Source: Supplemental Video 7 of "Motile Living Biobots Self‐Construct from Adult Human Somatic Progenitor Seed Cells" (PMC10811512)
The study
The authors grow multicellular, ciliated spheroids ("Anthrobots") from single adult human bronchial epithelial cells without genetic modification. They describe the spheroids' shape and movement, then place them on other living human tissue in vitro to see how they behave.

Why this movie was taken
It is one of two example recordings of a single Anthrobot placed in a scratched cell sheet; the two were chosen to differ in the bot's tendency to turn. The sheet is a confluent 2D layer of human neurons derived from induced neural stem cells. A long swath was scraped away mechanically, giving a scratch 400-1000 µm wide (here the pale vertical strip). Single panel, greyscale, no fluorescent markers and no drug treatment. Frames are 2.5 s apart for about 2 min, played at 5 frames per second. No clock or scale bar is visible in the frames seen. The number comes from the file's caption; the companion Video 6 is of the same type.

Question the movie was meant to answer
How does an Anthrobot behave in a scratch in a living neuron layer, and how does it interact with the scratch edges?

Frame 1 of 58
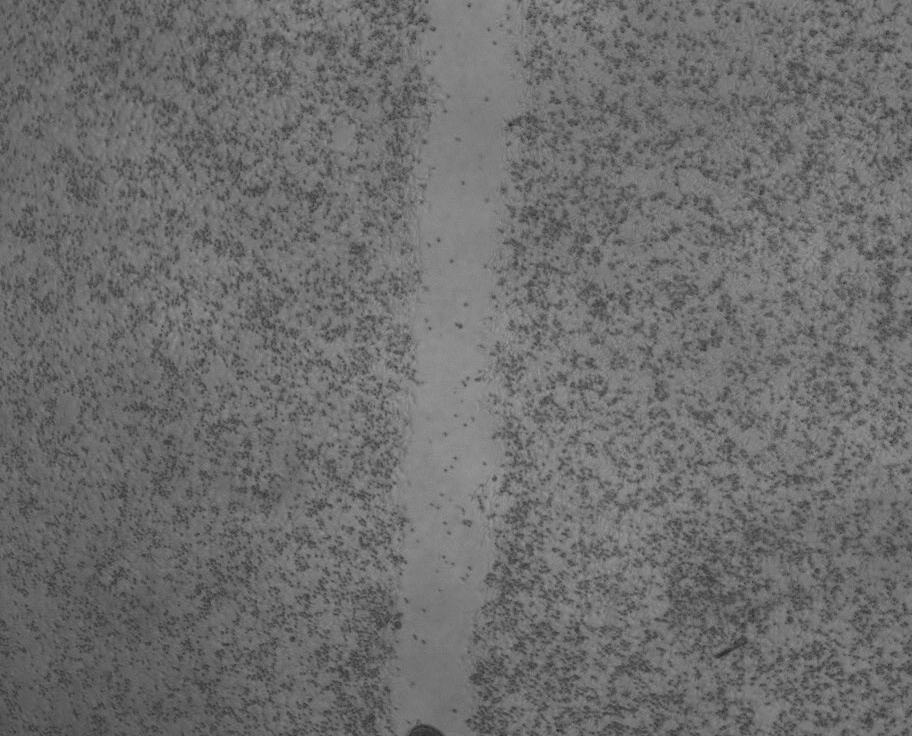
Two human tissues meet here: a wounded sheet of neurons and a self-propelled ball of airway epithelium. The neurons, derived from induced neural stem cells, form a dense layer of small cell bodies, presumably linked by neurites too fine to follow at this magnification. Scraping has cut the layer in two, leaving a bare channel with ragged margins, where fine fibrous material and scattered single cells or debris remain. The gap is open along its whole visible length, with no tissue bridging it.

The Anthrobot is just entering view at one end of the channel, where a smooth, dense dome shows; its many cell layers block transmitted light far more than the flat neurons do. In the airway, multiciliated cells beat to sweep mucus along a fixed surface. In an Anthrobot the cilia face outward, so the same dynein-driven beating pushes the whole body through the medium. How the cilia are distributed over the surface probably sets whether it runs straight or turns, but individual cilia are not resolved here.

The experiment asks whether the bot crosses the gap, follows its margins or turns at them. One frame cannot show whether it is moving; it lies within the gap, nearer one margin, with most of its body out of view.

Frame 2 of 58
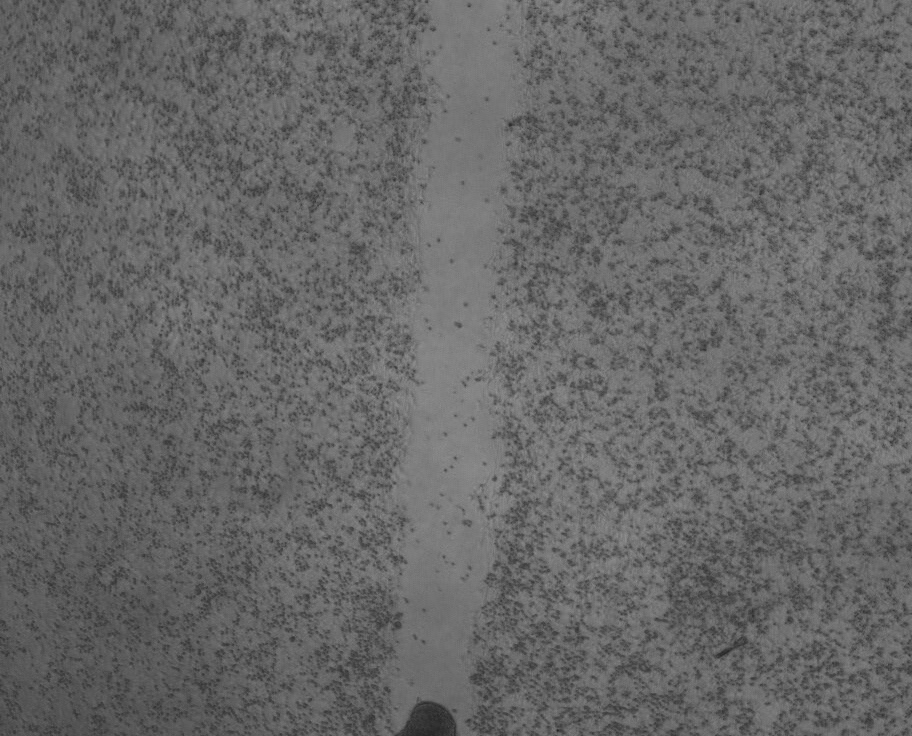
The Anthrobot is swimming up the channel: in 2.5 s its leading end advances by a little over a quarter of the gap's width. This movie has no scale bar, but the companion recording, in the same image format, has one. If the magnification is the same, the gap here is about 200-240 µm wide, narrower than the stated scratch range, and the bot moves at about 23 µm/s. The loose cells then measure about 10 µm, plausible for neuron bodies; a 400 µm gap would make them nearly 20 µm. The neurons and the scattered attached cells stay in place, which argues against stage drift. A current could still carry a loose body past attached cells, but cilia-driven propulsion is the likelier cause.

More of the body is now in view, and it is not a simple dome: a lower shoulder spreads from the rounded front toward the nearer margin. Such asymmetry could unbalance ciliary thrust and drag and so favour turning, but this one step runs mostly along the channel. The shoulder comes close to the neurons, but contact cannot be confirmed and the wound edge shows no displacement.

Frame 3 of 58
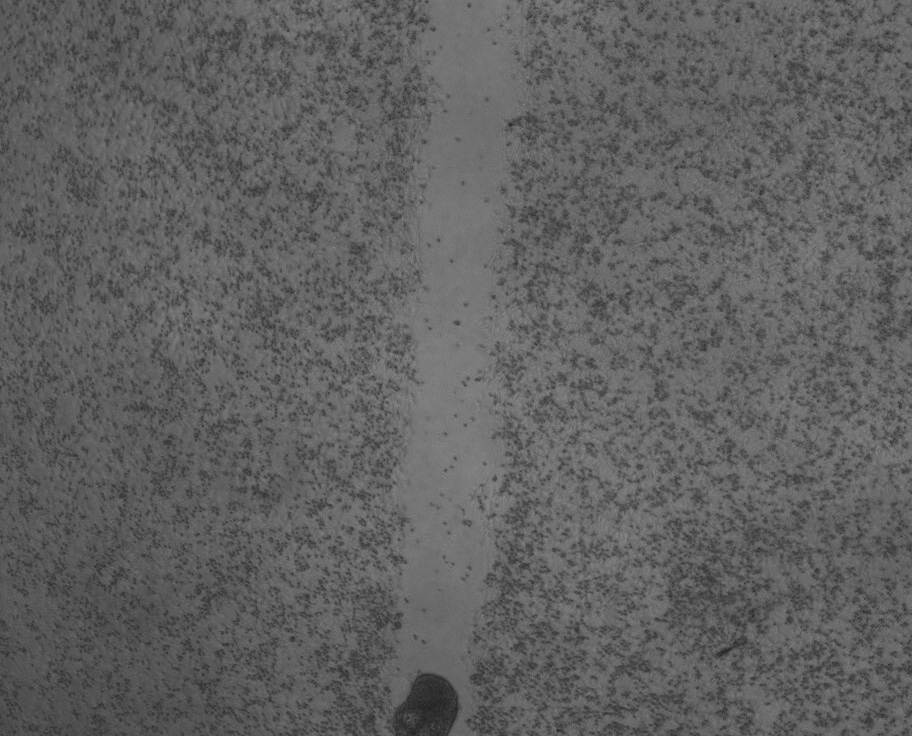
The Anthrobot keeps driving up the channel on a nearly straight course, its front advancing by about a third of the gap's width, slightly more than in the last step. On the companion recording's scale that is close to 28 µm/s. Sustained travel in one direction suggests that its ciliary thrust is, for now, well aligned along the body.

The emerging body shows that the "shoulder" is part of a side lobe, set off from the rounded front by a shallow notch, while the opposite flank is smoothly convex. The lobe has a paler, mottled interior, perhaps a thinner region, a cavity or enclosed debris; transmitted light cannot tell these apart. It lies against or very near the closer wound margin, yet the neurons there are not visibly displaced and the bot has not turned appreciably, so any contact has had little mechanical effect so far.

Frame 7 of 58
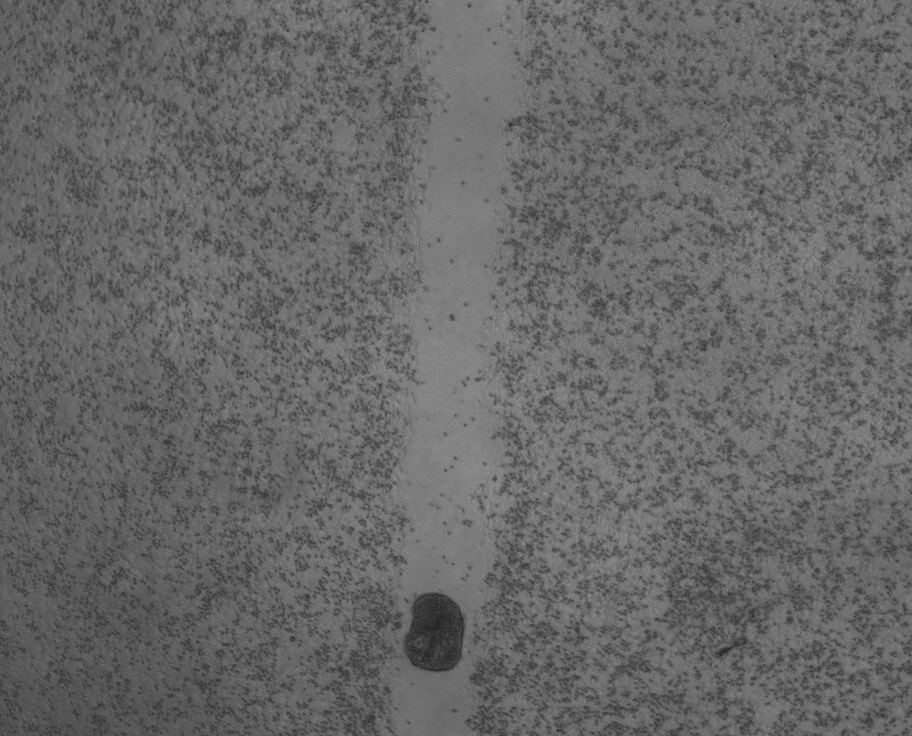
The Anthrobot swims fast, then slows, while its body turns. Its first two 2.5 s steps cover about 40% and then a third of the gap's width, but the last two only slightly more than a tenth each. Its long axis swings by nearly 20° overall, carrying the front toward the nearer margin: about 8° in the fast first step, a few degrees back, then about 14° during the two slow steps. Since turning occurs at both speeds, it does not by itself account for the slowing. Uneven ciliary thrust acting on a lopsided body could cause both changes; drag from the substrate or wound edge is another possibility.

With the whole body in view, the "side lobe" proves to be the rear of a single bean-shaped body, its notch facing the nearer margin. The bot fills about 70% of the channel's width, so it has little room to turn without meeting an edge. A narrow strip of bare gap now separates most of its flank from that margin, where the neurons and loose cells hold their places. The bot is not visibly stuck there or deforming the sheet.

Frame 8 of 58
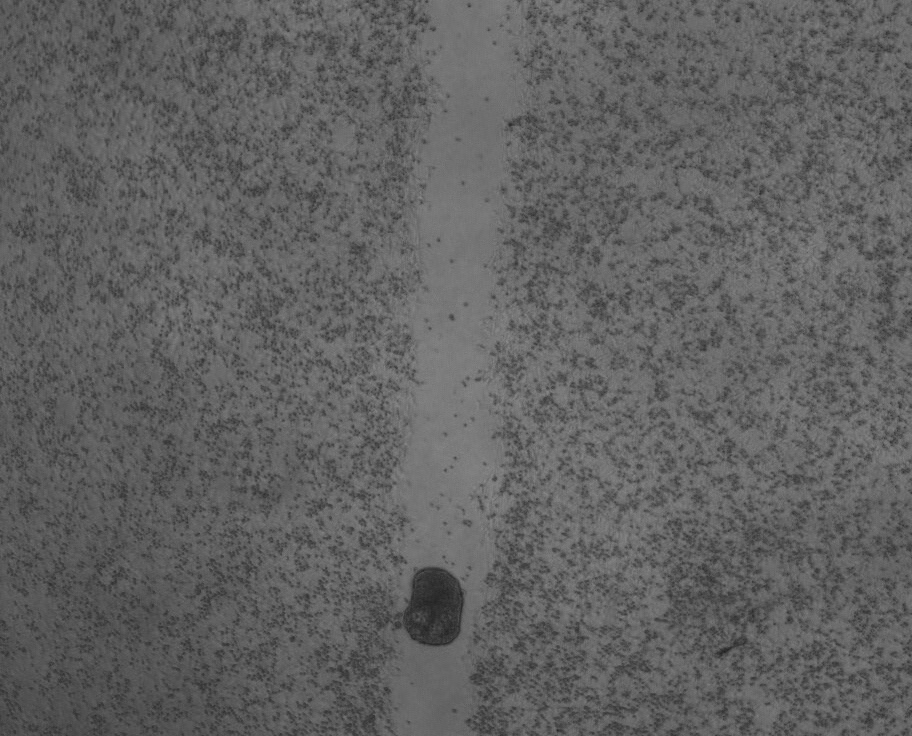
The Anthrobot has recovered its speed: its whole body advances up the channel by nearly a third of the gap's width in 2.5 s, roughly matching its earlier fast steps. The slowdown in the last note was therefore temporary. The bot now holds its orientation, with the long axis lying almost along the wound, so ciliary thrust probably drives forward travel again rather than rotation. That fits a passing imbalance between thrust and drag; a brief drag on the substrate or margin that has since released is also possible, but lasting adhesion is now unlikely.

The rear lobe passes very close to a small cell or cell cluster at the nearer margin, perhaps touching it, yet that cell stays in place and the bot is not deflected. The nearby neurons also keep their positions. So far the bot follows the edge without visibly pushing or remodelling it, although confinement between the margins and simple straight swimming could look the same.

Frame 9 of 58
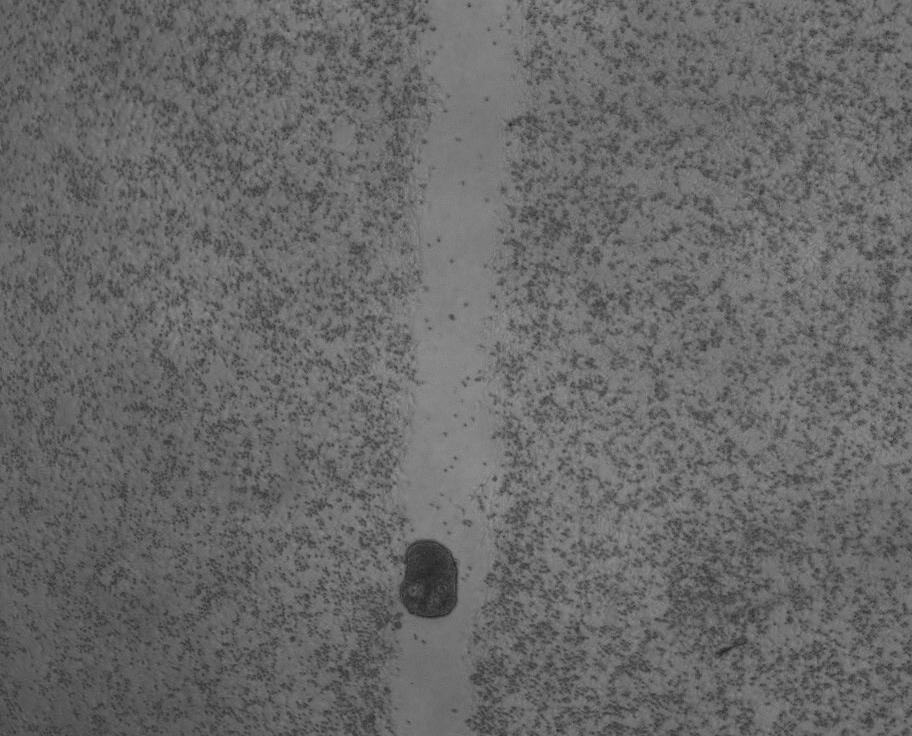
The Anthrobot holds its pace, covering about another third of the gap's width along the channel, so two successive fast steps now follow the slowdown. Its front swings about 6° toward the nearer margin without any loss of speed, and the path slants slightly the same way, so its flank now lies against or just over that ragged edge. Ciliary thrust therefore stays strong, with a slight turning bias that the lopsided shape could help to produce.

The small cell cluster that the rear lobe passed is left behind in place, showing that it was neither dragged nor carried off by any contact. A loose cell just ahead of the front is now covered by the body, and two small particles exposed in its wake lie where they were before it passed over them. Here the bot glides over material on the floor of the gap rather than pushing it along. Two pale patches now stand out in the rear, perhaps from a slight roll or tilt, but a focus change could do the same.

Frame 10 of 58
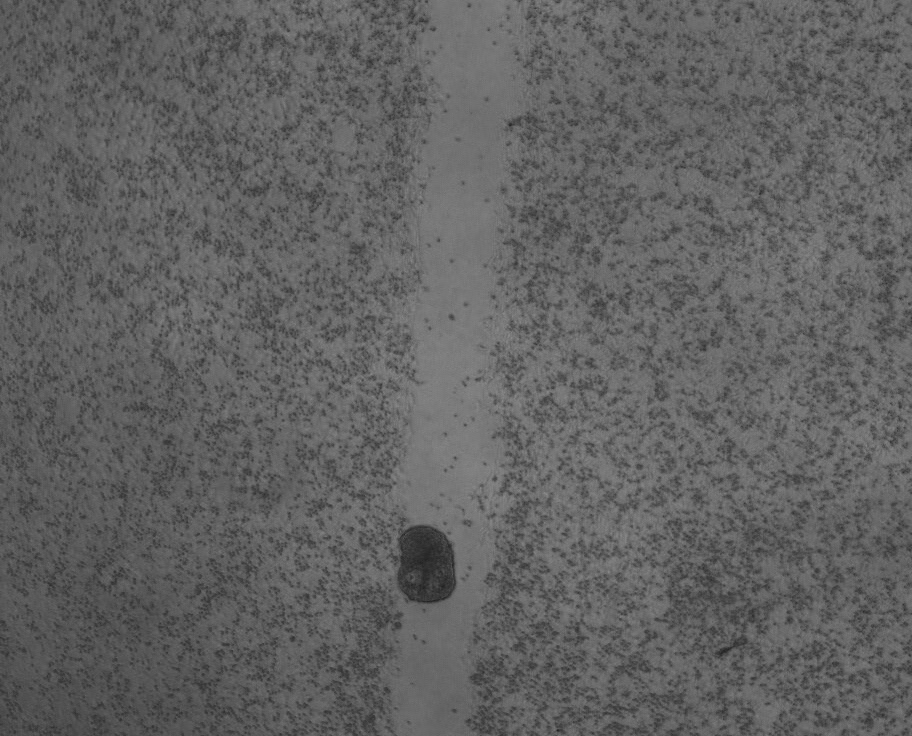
The Anthrobot slows again as it reaches the nearer margin: it covers a little under a fifth of the gap's width, roughly half its last steps, or about 15 µm/s on the companion recording's scale. The front swings about 6° further toward that margin, the same amount as in the last, fast step. The turn thus began before the slowdown and simply continues through it. A lasting bias in ciliary thrust could explain the repeated turning toward this side; contact drag along the flank, which now just overlaps the edge, would better explain the drop in speed.

The neurons beside the bot and the loose cells along its open flank keep their places, so any contact is still too gentle to deform the sheet visibly. One of the two pale patches in the rear has faded, which fits a slight roll, although a focus change remains possible.

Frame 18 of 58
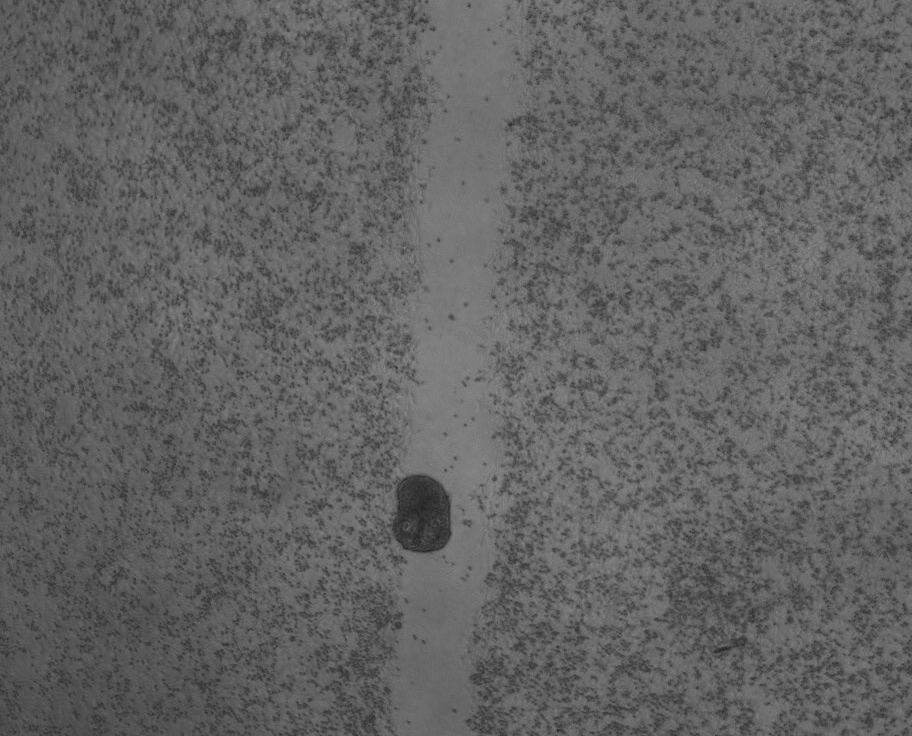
The Anthrobot nearly stalls against the nearer margin, then frees itself. For about 12 s it creeps less than a fifth of the gap's width in total, about 3 µm/s on the companion recording's scale, while its body edges over the neurons until roughly a fifth to a quarter of its width lies on them. It then turns its front roughly 10° back from the margin and speeds up over three steps, the last two covering about a sixth of the gap each, around 15 µm/s. The slowdown in the last note was therefore the start of a longer hold-up.

A stall at the edge and a recovery that comes with turning away favour contact drag over a thrust bias alone. The flank probably caught lightly on cells, neurites or matrix at the ragged edge while the cilia kept beating, until rotation released it. A temporary loss of coordinated ciliary thrust remains possible, since neither beating nor contact is resolved. The neurons beside it keep their places, so any grip was weak and reversible, and the bot continues along the edge without crossing the gap.

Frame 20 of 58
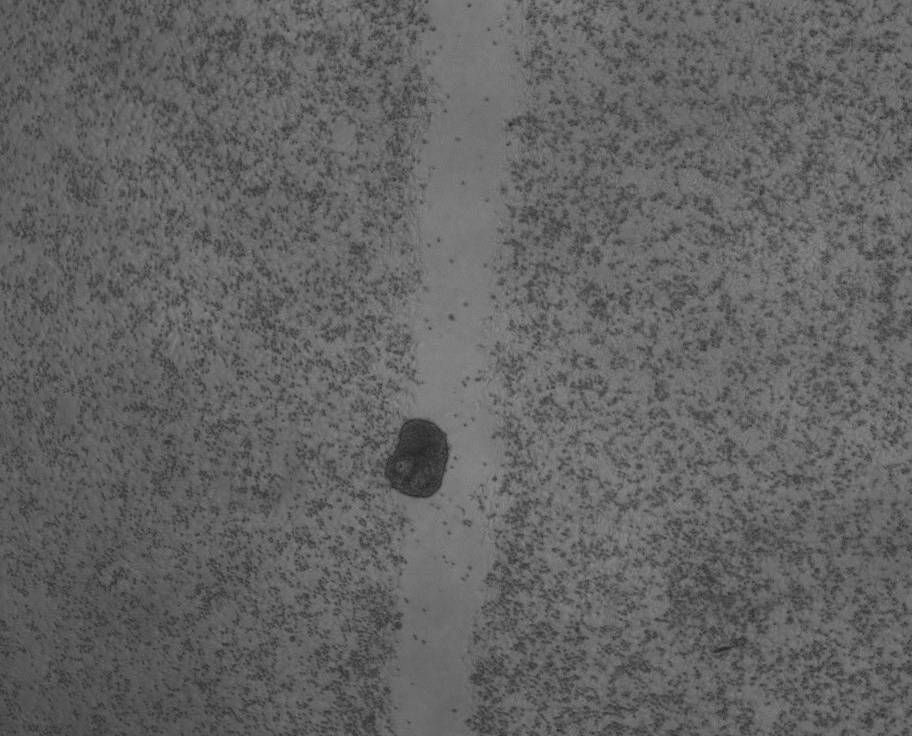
The Anthrobot is back at full speed, covering about 30% of the gap's width in each 2.5 s step, or 26-29 µm/s on the companion recording's scale. Its cilia therefore still propel it strongly after the hold-up, and it has not stuck to the tissue.

The front rotates about 16° further away from the nearer margin, yet the body drifts a little the other way, so that about a fifth to a quarter of its width, now mainly the rear lobe, overlaps the neuron layer. The bot is travelling partly sideways to its long axis, which means its net ciliary thrust probably does not follow its shape.

That overlap is about the same as during the stall, so overlap alone does not stop the bot: the stall needed a stronger local catch or a lapse in thrust. The neurons just uncovered and those alongside keep their places, so the bot probably glides above the sheet.

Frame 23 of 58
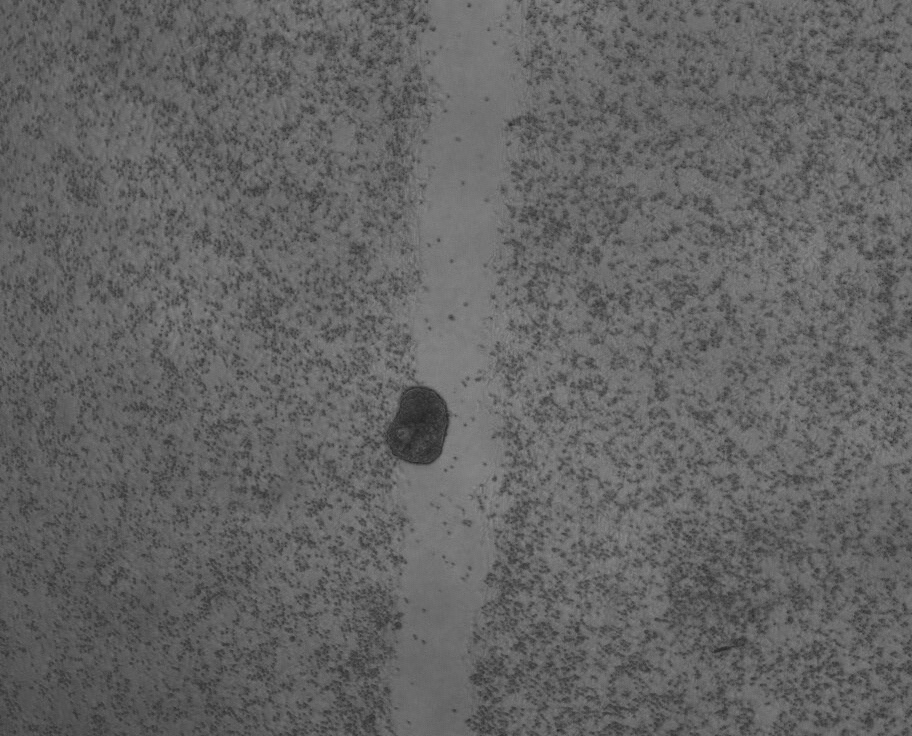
The Anthrobot slows again, but this time without turning. Over 7.5 s it covers only about 35-40% of the gap's width: about a fifth in the first step, almost nothing in the second, then about a tenth in the third. On the companion recording's scale, that is roughly 18, 5 and 10 µm/s.

Its orientation changes by no more than a few degrees and its sideways drift has stopped, with roughly a quarter of its width over the neurons. Earlier slowdowns came with rotation, so lost speed and turning need not share a cause. Here forward thrust probably weakens, or drag rises, without much net torque.

Because the bot was fast at much the same overlap moments ago, a patchy catch on raised cells or neurites under the rear lobe could explain the stop-and-go pace; fluctuating ciliary coordination could too. The neurons alongside show no displacement, and the bot continues along the edge rather than crossing the gap.

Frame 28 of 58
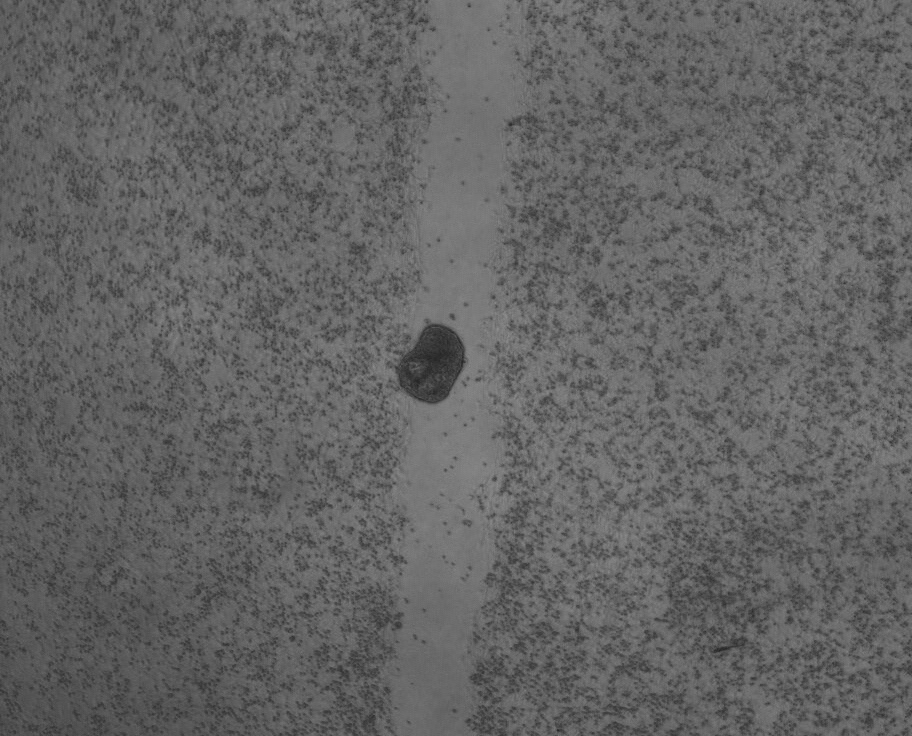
The Anthrobot pivots away from the nearer margin while it is slow, then swims free. For about 10 s it creeps forward at only about a tenth of the gap's width per 2.5 s step, while its front swings roughly 20° toward the open channel and its rear lobe pushes further over the edge, to about a third of the body's width. In the last step it covers more than a quarter of the gap, around 24 µm/s on the companion recording's scale, shifts sideways into the channel and leaves perhaps a fifth to a quarter of its width over the neurons. As it does so, the front swings about 8° back toward that margin.

The outward pivot while slow favours drag on the rear lobe over failing cilia: thrust against a held flank would swing the front outward, and the swing back as speed returns fits sudden release of that lobe. The lobe still slides along the edge, so any grip is slipping rather than firm. A temporary ciliary imbalance could produce the same turns. The uncovered neurons keep their places, so the edge probably steers the bot without itself visibly yielding.

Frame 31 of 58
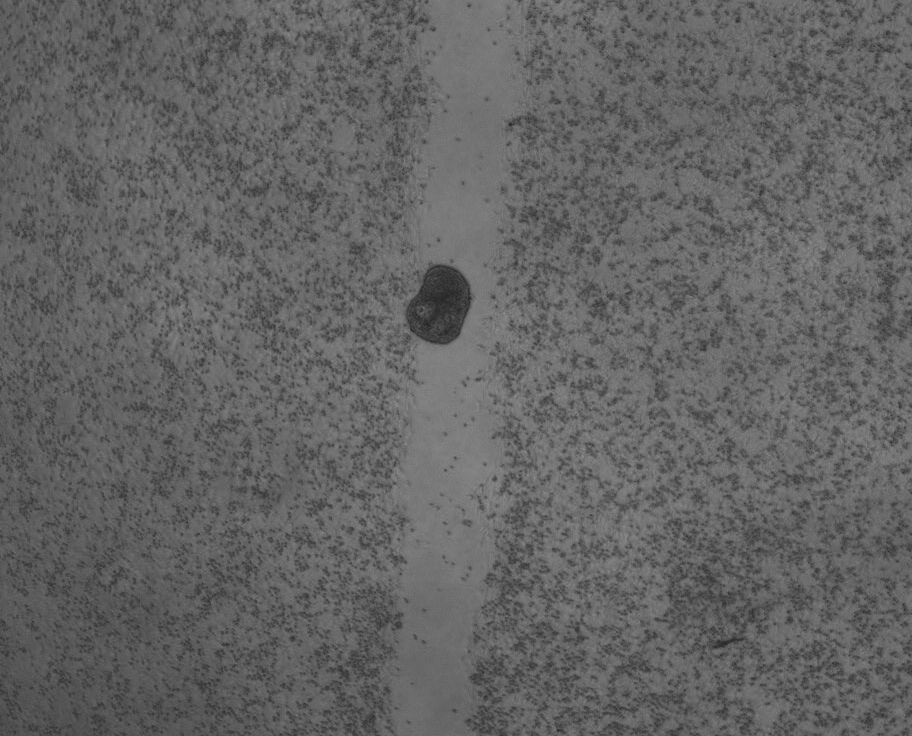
The Anthrobot keeps swimming with no new stall. After its fast release it eases to a little under a fifth of the gap's width per 2.5 s step, then builds back to nearly 30%, roughly 16 rising to 26 µm/s on the companion recording's scale. Its front eases back another 8° or so toward the nearer margin, spread over the three steps, so the outward pivot of the hold-up has been mostly undone while ciliary thrust again goes into travel.

Only the tip of the rear lobe, about a tenth of the body's width or less, still overlaps the nearer neurons. Smoother running with less overlap fits drag on that lobe as a cause of earlier hold-ups, but the remaining speed changes suggest that thrust may also fluctuate.

The bot drifts slightly sideways into the channel, matching its slant. The margin could be guiding it, but straight swimming on the heading left by the last turn would look the same. The neurons it passes stay in place. Its front runs onto a small cell cluster in mid-gap, which disappears under or against the body.

